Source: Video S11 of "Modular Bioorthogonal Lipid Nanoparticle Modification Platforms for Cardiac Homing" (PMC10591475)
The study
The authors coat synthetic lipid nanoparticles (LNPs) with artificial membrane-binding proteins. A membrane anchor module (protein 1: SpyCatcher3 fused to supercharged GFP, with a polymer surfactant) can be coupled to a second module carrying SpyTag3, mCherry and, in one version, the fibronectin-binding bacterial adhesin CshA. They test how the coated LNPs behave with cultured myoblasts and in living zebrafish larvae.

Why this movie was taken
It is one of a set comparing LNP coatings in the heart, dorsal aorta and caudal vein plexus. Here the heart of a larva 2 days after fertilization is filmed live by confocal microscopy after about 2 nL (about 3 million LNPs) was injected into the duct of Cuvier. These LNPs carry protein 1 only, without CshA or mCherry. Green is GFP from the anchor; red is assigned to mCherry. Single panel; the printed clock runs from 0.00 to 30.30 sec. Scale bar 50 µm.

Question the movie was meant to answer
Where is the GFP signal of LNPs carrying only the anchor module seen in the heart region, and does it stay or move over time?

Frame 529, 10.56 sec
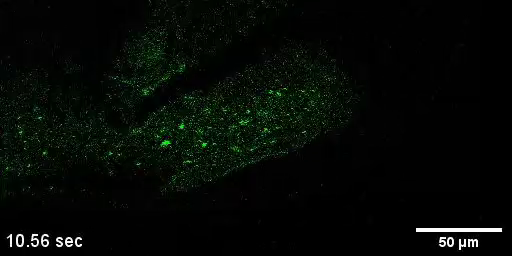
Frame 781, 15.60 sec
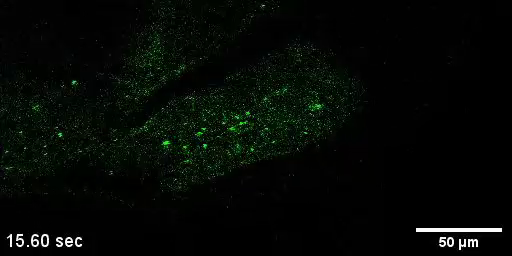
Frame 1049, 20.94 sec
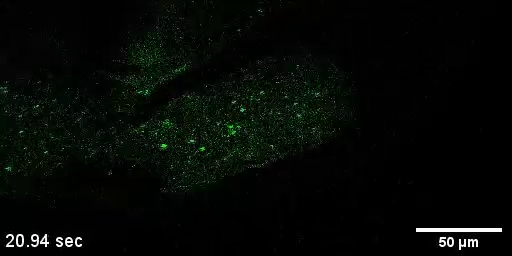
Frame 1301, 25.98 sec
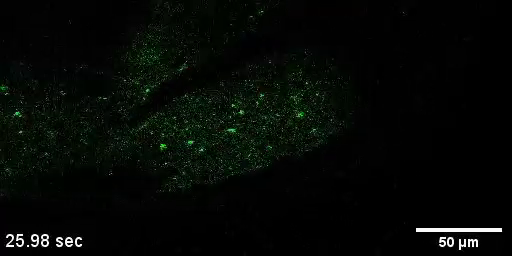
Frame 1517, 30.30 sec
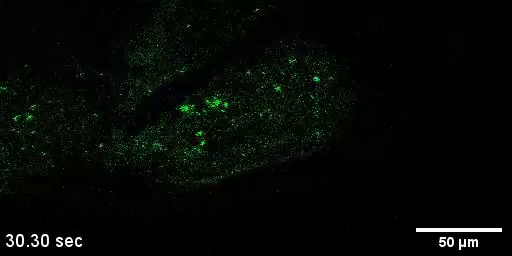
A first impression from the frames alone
Clusters that look lost late in the movie reappear at another beat phase, so the apparent thinning may not be release. After about 18 s the gap-side pair member is weak or missing in expanded-phase frames (1083, 1213, 1257, 1387), yet a pair with its usual spacing is clear in other phases (997, 1127, 1170, 1300, 1473, 1517). Frame 1170 also carries a rich set of chamber puncta, broadly like frame 217. In the kymograph the brightest punctum's band shifts slowly toward the gap by an estimated 1-2 µm and its beat waveform changes. Inference: a small tilt or focal drift has moved some wall-held clusters out of the section at one phase only. This weakens my earlier suggestions that a mid-chamber cluster may have been released near 18 s and that detachment contributed to the roughly 40% fall in puncta at one matched phase. It matters because a single-phase count would wrongly read as LNP loss.

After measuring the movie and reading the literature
Particles vanish at one heartbeat phase, not another
In one beating fish heart, a nanoparticle cluster that seems to fade away over 30 seconds when the heart is relaxed stays just as bright at another moment of the same beats, so its disappearance is not the particles coming off; for the other fading clusters this is likely but could not be checked one by one.

What could not be shown comes first. Of 16 bright clusters seen early in the relaxed heart, 7 fade below half by the end. Only 1 of those 7, the gap-side member of the close pair, could be followed reliably to the contracted heart; the other 6 are untested. There is no z-stack.

For that one cluster the first reader was right. I sorted all 507 unique frames by beat phase. In the relaxed part of the beat it fades steadily from 106 to about 45 units. Around and just after the contraction peak, in the same beats, it holds at 101 to 95. Moved sham windows mostly read 3 to 14, so this is the cluster and not background. A cluster washed off the wall could not be missing and present within a third of a second. The fade is a ramp, not an event at 18 s.

Chamber totals point the same way, less decisively. Relaxed-phase punctate signal drops to about 0.45 of its start, below the 0.72-0.74 that dimming alone predicts, in 4 of 10 phase bins. At the contraction peak it keeps 0.93, above the predicted 0.66. The other five bins are consistent with bleaching. An upper cluster brightens meanwhile. Gains beside losses are what a shifting optical slice gives, but the tissue-side neighbour also fades at phase .92, and release of a minority is not excluded. A relaxed-phase count alone would read 31 to 17; near the contraction peak, 29 to 31.

Two parts of the original argument need trimming. Frames 1213 and 1387 are at a phase where the cluster is already dim early, and frame 1517 is at a phase where identity is uncertain.

The cause is inferred. The brightest cluster shifts about 1.2 µm, mainly in the relaxed phase, and nearby still tissue keeps its pattern, which suits a change in relaxed heart position; the left chamber changes at every phase, which suits focus drift. I leave this open.

The full pattern does not repeat: 0 of 2 other heart movies. S8 loses slightly more than bleaching in 3 of 10 bins, without a clear phase split; S5 has a phase dependence, but in wall outline rather than clusters.

The paper's text, Figure 6, Figure S27 and methods show no time course, gating or focus check. That the imaged plane differs between cardiac phases is established (PMC4428079). What remains is one measured case and a counting caution for this movie, not new biology.

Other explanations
1. Release of clusters: for the gap member 0.03; as main cause of the chamber loss 0.15. FOR: 7 of 16 bright relaxed puncta fall below half, 6 of them unfollowed; 4/34 puncta at phase .05 also fall below half. AGAINST: punctate total at bin 0 stays above the bleach prediction.
2. Bleaching alone: 0.03. FOR: diffuse falls to .81-.85, and 5 of 10 bins are consistent with it. AGAINST: same dimming at all phases but punctate ratios .44 to .93.
3. Phase mis-sorting or duplicated frames: 0.02. AGAINST: no duplicates, stable rate, tight phase curves. It does explain frames 1213 and 1387 in the first reader's list.
4. Late pair made of different clusters: 0.06 for phases .02-.25 (frames 997, 1127, 1170, 1300, 1473), since the gap member tracks .42 to .04 and returns within 1 px. For frame 1517 (.92) identity is uncertain, because the cluster is invisible at .74-.86.
5. Threshold exaggeration: bleach simulation uses the same threshold; single-cluster traces use none.

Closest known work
PMC4428079 (opened), nearest: review of beating-heart microscopy stating that residual axial motion prevents imaging the same plane of the heart across cardiac phases. Same principle. Left as new: one larval zebrafish case where a slow change makes a particle fade at one phase only, with numbers.
PMC6858381 (opened): optical gating in zebrafish hearts, correcting drift and loss of phase lock over about an hour or more. Same organism and need for phase matching; not about false particle loss in 30 s.
PMC8384253 (opened by keyword): endogenous vesicles in zebrafish; passages returned held no beat-phase counts.
PMC4263077 (not opened, listed): gated beating-heart imaging.

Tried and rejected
One-to-one tracking of all relaxed puncta: 11 of 16 lost on the way. Noise-corrected correlation at fast phases: values above 1, reliability .3-.7, not used. Tracking through .74-.86: cluster invisible. First drift script failed on a library argument, rerun. Step at 18 s: rejected for a ramp. Earlier statement that S8 fades 'about as dimming predicts': withdrawn, 3 of 10 bins lose more. S12 as bleaching control: not comparable. Searches showed no listed title or abstract on phase-dependent false loss of nanoparticles in a zebrafish heart; open papers only.

